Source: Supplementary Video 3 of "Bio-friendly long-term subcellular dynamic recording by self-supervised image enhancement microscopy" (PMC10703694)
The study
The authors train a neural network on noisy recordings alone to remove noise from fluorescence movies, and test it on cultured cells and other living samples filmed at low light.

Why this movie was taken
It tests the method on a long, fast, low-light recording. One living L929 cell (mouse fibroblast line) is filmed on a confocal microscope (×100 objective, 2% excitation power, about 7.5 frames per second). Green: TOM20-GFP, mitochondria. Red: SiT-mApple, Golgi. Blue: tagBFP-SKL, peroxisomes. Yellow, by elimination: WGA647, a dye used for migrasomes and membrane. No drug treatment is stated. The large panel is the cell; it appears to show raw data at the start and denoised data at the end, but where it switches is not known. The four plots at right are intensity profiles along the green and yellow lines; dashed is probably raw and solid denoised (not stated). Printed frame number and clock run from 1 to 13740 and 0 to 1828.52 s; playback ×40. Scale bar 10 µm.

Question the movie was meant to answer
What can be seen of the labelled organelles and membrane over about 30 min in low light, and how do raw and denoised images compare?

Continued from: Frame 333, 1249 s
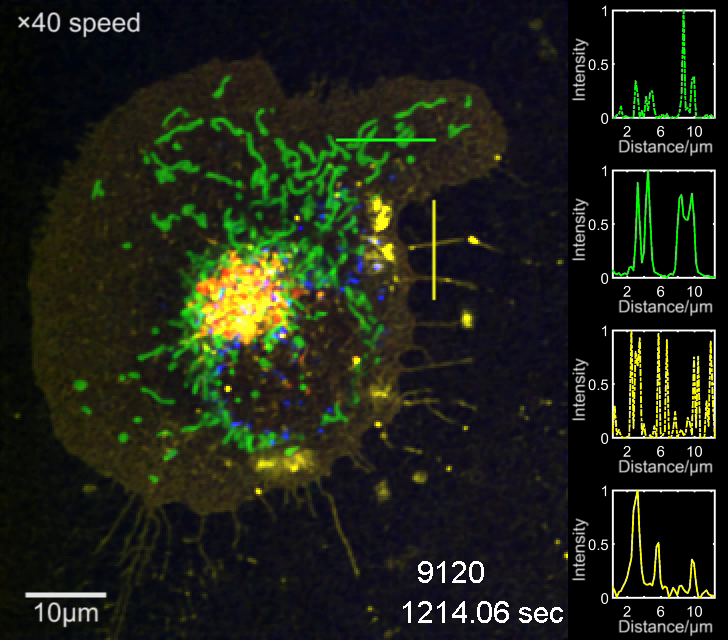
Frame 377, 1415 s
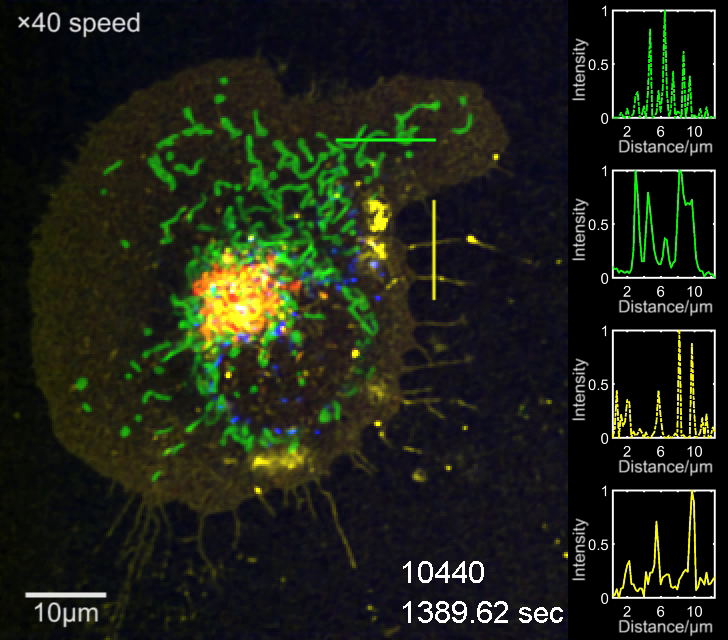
A mitochondrion near the lamellar margin divides in plain view. A rod about 3 µm long thins at its middle, and between about 1262 and 1266 s on the printed clock it becomes two round pieces that move slightly apart and stay separate for the rest of the interval. Constriction before separation is what Drp1 does to membranes (PMC6286342), and this is the clearest fission in the recording so far, although Drp1 is not labelled and only the outer membrane is seen. The wavy mitochondria elsewhere in the lamella become shorter pieces too: the mean length falls from about 3.7 to 2.5 µm while the pieces become more numerous.

The bright WGA body at a fibre tip is gone within seconds, by 1218 s, and leaves the fibre in place, so it was lodged debris rather than a new migrasome. The broad 3 µm peak goes with it, returning the 2, 5.5 and 10 µm pattern. The 5.5 µm fibre keeps only a short stub beyond its migrasome candidate, so its loss of length is lasting. The fibres' relative heights swing because of noise and normalization, not necessarily growth.

In the side lobe, separate distal pieces give way to a hooked tubule; fusion or bending into focus could explain this. Along the mitochondrial profile, tubules hold near 3 and 4.5 µm, while a small 6.5 µm peak appears only at the end, possibly a neighbour sliding in. The cell still does not advance.

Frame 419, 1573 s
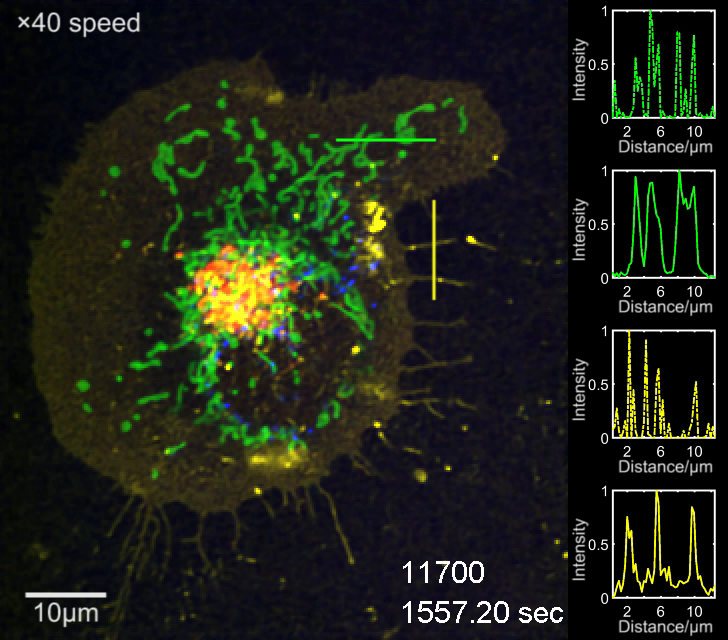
The mitochondria lengthen and line up near the cell centre while isolated ones at the periphery become compact. Between the Golgi and the side lobe, short wavy pieces give way, from about 1473 s on the printed clock, to longer, straighter tubules pointing toward the lobe. Fusion, or tubules aligning along shared microtubules, could each do this. In the lamella, short pieces give way to curved tubules around an open loop, so the fragmentation I described there has not simply continued. Near the margin, a rod rounds to a spot, through contraction or tilt, while the two halves of the divided rod stay apart. Along the mitochondrial profile, the 6.5 µm tubule comes and goes, then merges into a broad 5-6 µm peak, probably by sliding against its neighbour.

On the lamellar side of the Golgi/WGA core, small spots and short streaks carrying WGA and probably some SiT-mApple become conspicuous and change place between frames, as membrane carriers would.

WGA flickers at the margin between lamella and lobe from about 1485 s, shifting place every few seconds, so it is drifting debris touching the cell rather than a ruffle. A 7 µm WGA peak lasts only briefly, as drifting debris would, while the remaining fibres hold and the cell does not advance.

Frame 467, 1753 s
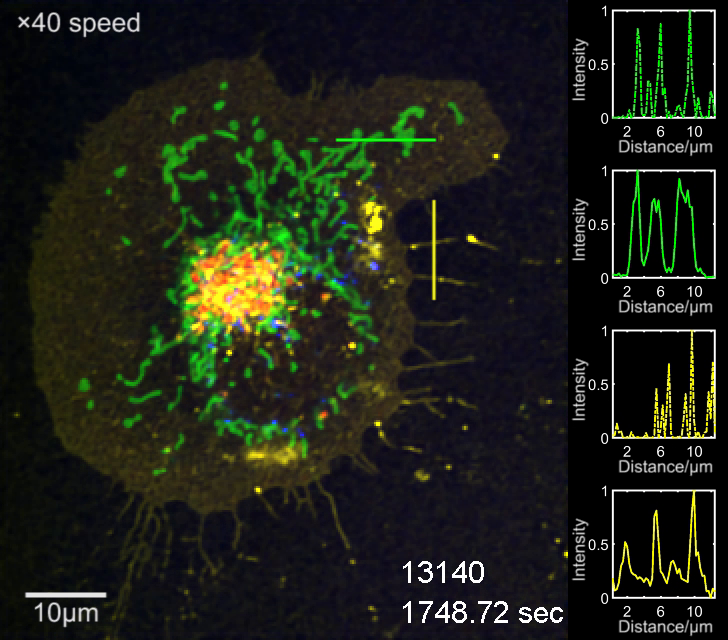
The mitochondrial network partly breaks up again where it had just lengthened. Between the Golgi and the side lobe, the tubules nearest the Golgi become short and bent after about 1621 s on the printed clock, while those leading into the lobe become branched but keep their direction; the lamellar loop opens into hooks and rods. Drp1-driven fission probably contributes, although tubules sliding apart or tilting out of focus could look similar. In the lobe, a stretched tubule shortens into a compact hook after 1621 s, while on the lamellar side a wavy tubule forms where there were short pieces, so remodelling still runs both ways. Along the profile, three groups of tubules keep their places, with only the 5 µm peak shifting slightly.

A SiT-mApple spot appears on the arc across the nucleus by about 1709 s, perhaps a Golgi-derived carrier, like spots seen on the same arc in the first half of the recording.

The long fibre under the nucleus sheds another bead: the bright spot at its tip separates at about 1640-1680 s and stays behind as the fibre draws back. This resembles the breakage of retraction fibres into small vesicles, though nothing here proves a vesicle. The WGA patch between lamella and lobe leaves early, as drifting debris would. The other retraction fibres hold at 2, 5.5 and 10 µm, and the cell does not advance.

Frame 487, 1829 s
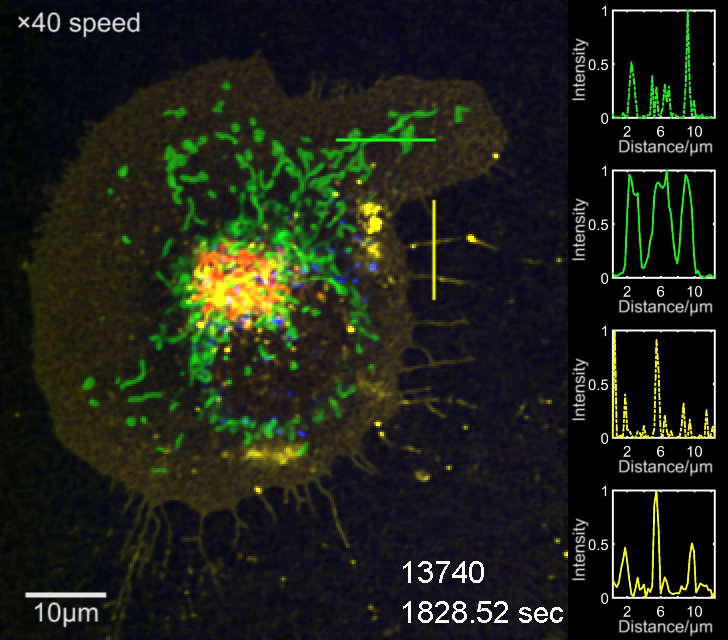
The mitochondria are still remodelling reversibly at the end of the recording. In the side lobe, the compact hook I described straightens into a longer tubule by the end, its tip reaching roughly 2 µm farther toward the lobe margin, so its earlier shortening was probably folding or motor pull-back rather than lasting contraction. Along the profile, the middle peak broadens from about 5.5 µm to 5-7 µm, probably as neighbouring tubules slide apart, while the flanking groups shift little. On the lamellar side, the wavy tubule breaks into a shorter hook and small pieces, through fission or loss of focus.

The SiT-mApple spot across the nucleus slides roughly 2 µm along the perinuclear arc, then fades by about 1800 s, consistent with a mobile carrier or one leaving the focal plane.

The remaining retraction fibres and migrasome candidates stay anchored, and the final drop of the 10 µm WGA peak is within its usual fluctuation. Over 30 minutes this cell did not migrate and its outline hardly changed, but its centre did: the tail withdrew, several fibres broke or shortened, and the nucleus-side organelles drew away from the fibre-bearing margin. Its lamellar mitochondria also ended shorter and broader than they were ten minutes in, so mild stress cannot be excluded.

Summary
In this L929 fibroblast, mobile mitochondria surround a Golgi/WGA core while the cell outline changes little and its trailing attachments fail one by one. Microtubule motors probably position the organelles, and fission and fusion probably reshape the mitochondria. Printed-clock times follow. From 0 to about 253 s, the tail mitochondrion's leading end moves roughly 11 µm inward, while the membrane tail thins and shortens; a lagging outer piece returns at about 0.02 µm/s and is inside the cell by about 890 s. Part of the lamellar margin creeps out 2-3 µm over the first 400 s, then draws back slightly. A mitochondrial arch assembles between 304 and 390 s. A hold at about 425 s switches to the denoised view, exposing tubules, peroxisomes and retraction fibres. The arch breaks between 444 and 472 s. Two lamellar tubules join into a hairpin by about 987 s, which comes apart between 1054 and 1194 s. A rod near the margin divides at 1262-1266 s. Perinuclear tubules lengthen after 1473 s and partly shorten after 1621 s. One fibre breaks at 500-535 s, another collapses at 1014-1022 s, and a third loses its far end at 1170-1214 s; the near parts keep the WGA peaks at 2, 5.5 and 10 µm. The cell does not visibly migrate.

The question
The movie answers this partly. Raw frames show the core, some mitochondria and faint fibre strands; averaging several raw frames brings out the same fibres and arch that denoising shows, so these were in the data. Denoised frames also show discrete tubules, individual peroxisomes, the cell margin, branched fibres and candidate migrasomes, which can be followed for over 20 minutes. On the mitochondrial line, one raw profile correlates with the denoised one at about 0.7, and a nine-frame raw average at 0.93. A raw mitochondrial peak near 10.5 µm at 0 s, absent after denoising, does not recur 4-27 s later, so it was probably noise. The WGA profile is noisier (about 0.3 for single frames, 0.77 for a 25-frame average). There is no high-light reference, so lost fast signal cannot be excluded. Fission, fusion and migrasome identity remain unproven, and frames 4 s apart do not test 7.5-per-second dynamics. The printed clock changes its frame interval from 0.130 to 0.133 s at the hold, so the jump from 425 to 440 s is mostly bookkeeping.

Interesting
First, lamellar mitochondria fragment. Separate pieces rise from 7-8 at 608 s to about 16 at 800-890 s, partly rejoin, and end with mean length down from 7.7 to 2.2 µm and width up from about 0.7 to 1.0 µm, with most TOM20 area kept. This could be mild light stress or ordinary fluctuation. My confidence is high for the shape change and low for the cause. Unilluminated controls, a membrane-potential dye and Drp1 inhibition would test it.

Second, the Golgi/WGA core, the perinuclear arc and the WGA patches beside it all shift roughly 2.5-4 µm away from the fibre-bearing margin while thin cytoplasm keeps the outline in place. The cell could be repolarizing before moving. I am sure of the shift, unsure of its meaning. Centrosome and nuclear labels, longer filming and dynein inhibition would help.

Third, the retraction fibres fail without cell advance. A long fibre beneath the nucleus loses about 7 µm between 608 and 1829 s and leaves beads where its end had been. This resembles retractosomes, which arise from broken fibres within minutes in a beads-on-a-string pattern (PMC11473597), but they are below the resolution here. Membrane recoil under tension is the best reading. Integrin and tetraspanin-4 labels, z-stacks and laser cutting could distinguish recoil, detachment and true migrasomes.

